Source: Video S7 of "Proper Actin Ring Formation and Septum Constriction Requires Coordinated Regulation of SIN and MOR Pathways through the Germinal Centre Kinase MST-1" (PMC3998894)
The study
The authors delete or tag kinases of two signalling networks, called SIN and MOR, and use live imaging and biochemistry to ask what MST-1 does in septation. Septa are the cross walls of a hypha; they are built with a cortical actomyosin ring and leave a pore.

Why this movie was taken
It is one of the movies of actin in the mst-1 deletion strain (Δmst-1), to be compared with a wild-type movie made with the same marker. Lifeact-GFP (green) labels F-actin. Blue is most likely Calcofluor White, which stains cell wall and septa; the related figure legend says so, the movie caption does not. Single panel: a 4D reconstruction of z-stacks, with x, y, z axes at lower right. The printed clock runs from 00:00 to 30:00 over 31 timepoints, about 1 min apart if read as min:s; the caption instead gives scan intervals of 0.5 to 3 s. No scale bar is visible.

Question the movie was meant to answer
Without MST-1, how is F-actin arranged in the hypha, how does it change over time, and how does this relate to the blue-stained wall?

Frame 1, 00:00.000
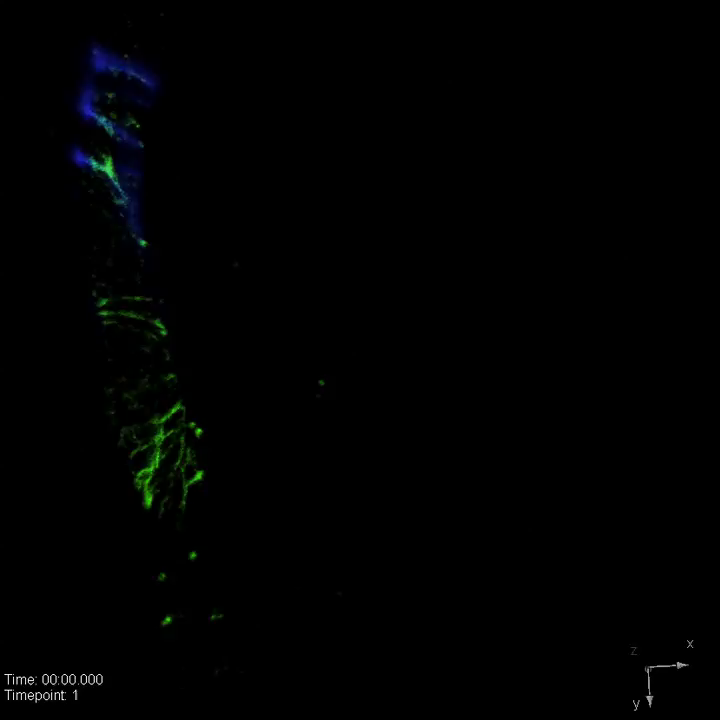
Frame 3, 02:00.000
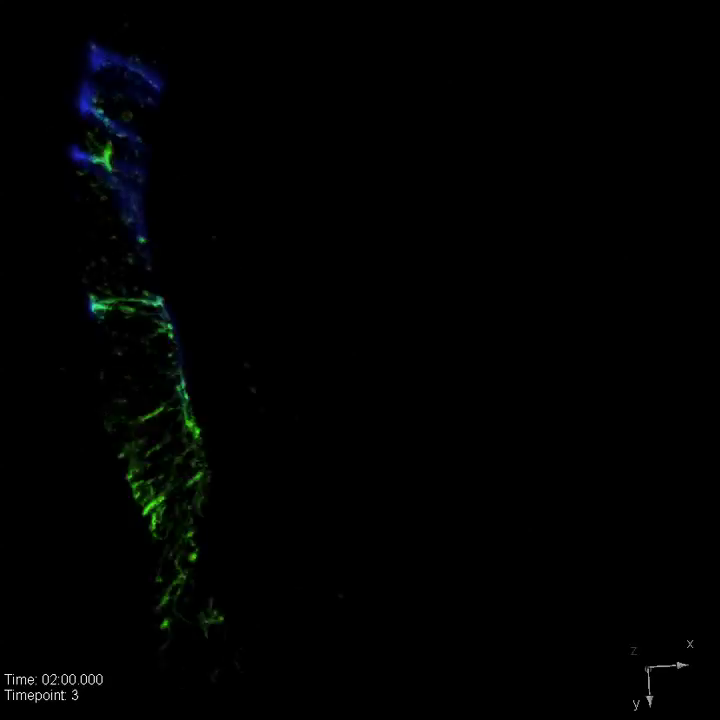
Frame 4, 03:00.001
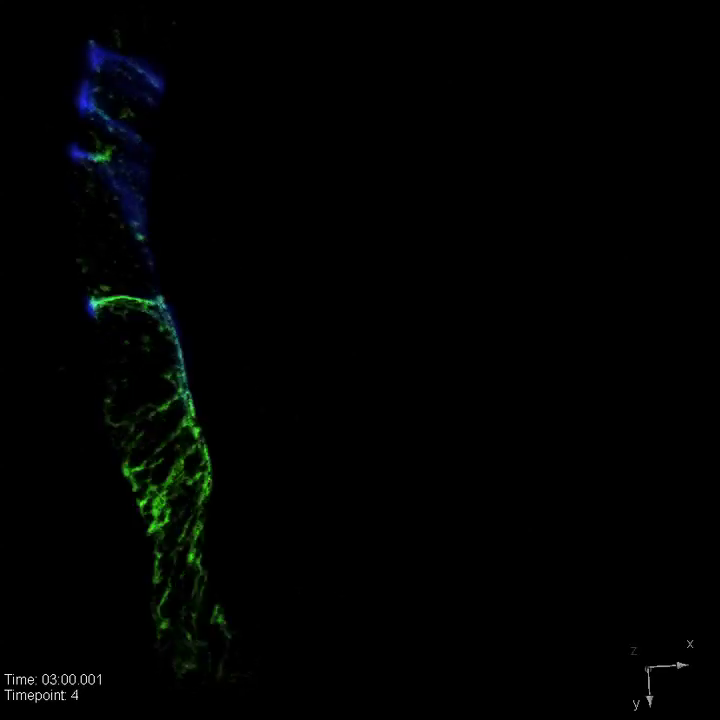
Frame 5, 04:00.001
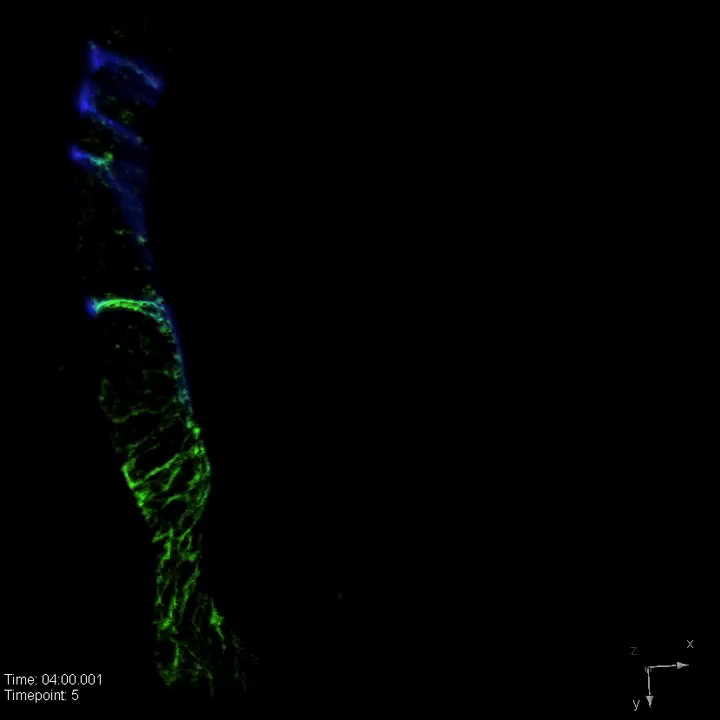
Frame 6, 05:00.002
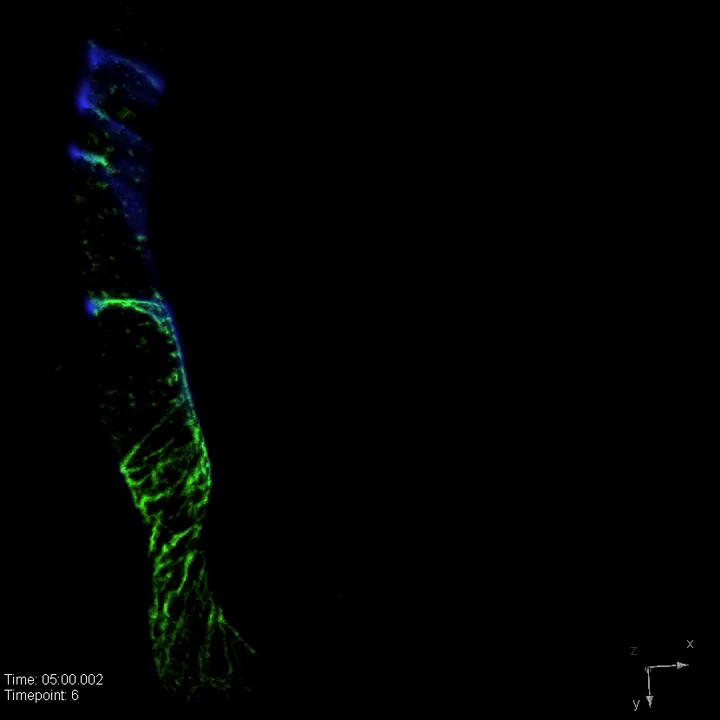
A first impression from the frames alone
Septal sites arise one after another along a continuous one-sided actin-then-wall track, at roughly regular intervals. Seen in frames: strong transverse actin appears at site 1 by frame 2, site 2 by frame 8 and site 3 around frames 13-16, with the branch-base cable from about frame 15. Each lies further from the old stained zone. Lifeact occupies the side wall between sites first, Calcofluor follows, then Lifeact thins as the next stretch becomes active. Faint stain also seems to run from the old oblique band's tail to septum 1, so the stained track may be continuous over the whole view. Established: wild-type tangles condense to one ring, and cables can travel from a forming septum toward the next site. Inference: in the mutant the relay may fail to switch off, so a moving front of actin and wall synthesis seeds a new site every several minutes. Alternatives are a hidden helix, or a polarity cue lying along one side.

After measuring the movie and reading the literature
Linked septa condense in turn from one tangle
In one hypha lacking the kinase MST-1, a long tangle of actin condenses bit by bit into three cross-wall sites joined by a stripe of new wall on one side; actin already lies near the second site before the stripe appears, but whether the stripe helps to place the next site is untested.

The tests that would settle cause, tracing the raw stacks, cutting the link and scoring many hyphae, could not be run. What follows rests on one hypha with three sites and two links.

A fungal septum normally begins as a loose cortical tangle of actin cables that compacts into a single ring. In wild-type Video S5 this leaves one septum and no trail. In this Δmst-1 hypha, three transverse sites and a branch-base cable appear over 30 minutes, joined by a stripe along one side.

The stripe is real. Between sites 1 and 2, right-wall Lifeact climbs from 2 to 40 and Calcofluor from 1 to 44 within seven frames, while the left wall stays at or below 3 and 1. Actin later thins and the stain remains. Sites arise in order: interior actin is half-maximal at frames 4 and 8, and a stable third arc is seen at about frames 14-16.

Two parts of the reading fail. Gaps shrink, about 137, 108 and 77 pixels, so spacing is not regular. Nor is there a steady wall front: stain over the upper link rises together at frames 4-6, and most of the lower stretch at frames 20-25.

The evidence on a relay is mixed. Against it, the tangle already lies near site 2 in frame 1, when the upper link is dark. For it, the upper link appears four to five minutes before the site 2 arc, and the tangle signal in that band dips before the arc forms. At the lower link, tangle and link actin appear together, though stain follows later. A focus change in the first frames could exaggerate the tangle's spread.

I favour one over-extended tangle condensing piecemeal into an open, stepped spiral. Site 2 passes through an open oval and site 3 is a V with arms at different heights. The paper calls this hypha an open actin spiral and shows Calcofluor spirals in 3D. The helix itself is inferred from a projection.

In Video S4 the formin BNI-1 runs along one wall from about 3.5 to 10 minutes, before a new septum at about 14 minutes. That septum forms inside the swept stretch, not at its end, and three septa were already present at the start. Videos S3 and S6 show single sites without a persistent link.

The authors already propose that an unended trigger signals into the neighbouring area, giving sequential septa or spirals, and Fig. 3D prints these frames. Only the one-sidedness and relative timing measured here go beyond what I read.

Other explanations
1. Relay, the wall-side track helps place the next site (about 23%). For: in S7 the upper link precedes the site 2 arc (frames 3-4 vs 8); in S4 a BNI-1 track extends down one wall (threshold-30 front y=240→361, about 3.5→10 min) before a new septum at y≈292 at about 14 min. Against: tangle is near site 2 before the upper link; the S4 septum forms about 70 px short of the furthest front, after the track faded, and its left foot becomes brighter (188 vs 130) where there was little track; three S4 septa already coexist in frame 1. The deciding test, cutting the link, was not done.
2. Unended initiation signal spreading into the neighbouring area, links as by-product (about 16% as a sufficient account; may also lie upstream of the best explanation). For: authors' proposal, citing S4. Against: no signal reporter imaged.
3. Fixed one-sided polarity or geometry cue (about 5%). For: the link stays on one side and reaches the branch base. Against: one viewing angle only.
4. Imaging artefact (about 1% for the upper link, more for the apparent spread of the tangle). Against: both channels agree and the opposite wall is empty in the same frames.

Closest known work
PMC3998894 (source, opened in passages and figures), the nearest: same hypha, open spirals, sequential sites from an unended trigger. Left as new: only the measured one-sidedness and the relative timing of tangle, link and arc in 1 hypha.
PMC4011870 (opened, passages): wild-type tangle of roughly helicoid cables about 35 µm long, asymmetric compaction, proto-ring migrating about 4 µm (one stated example). Same precursor; ends as one ring.
PMC8262875 (opened, passages): Sordaria GCKIII kinase SmKIN3 (correspondence to MST-1 is my inference); S668/S686 phospho-mutants hyper-septate near branches in stained hyphae. No spirals or live actin order in the passages read.
PMC3804505 (opened by keyword, one general passage): nothing on spirals. PMC4587736 and PMC10971303: search results only, not opened. Searches on spiral septa elsewhere returned no matching case.

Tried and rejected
Steady-front fit to Calcofluor: fronts jump and depend on threshold. Regular spacing: gaps decrease, two intervals only. Site 3 onset by threshold: crossed early by the tangle, so arc read by eye. Lower-crop registration: failed because content changes. Smooth helix: no lengthwise run on the left. My first statement that the link is no earlier than the site: withdrawn, since the upper link (frames 3-4) precedes the site 2 arc (frame 8).

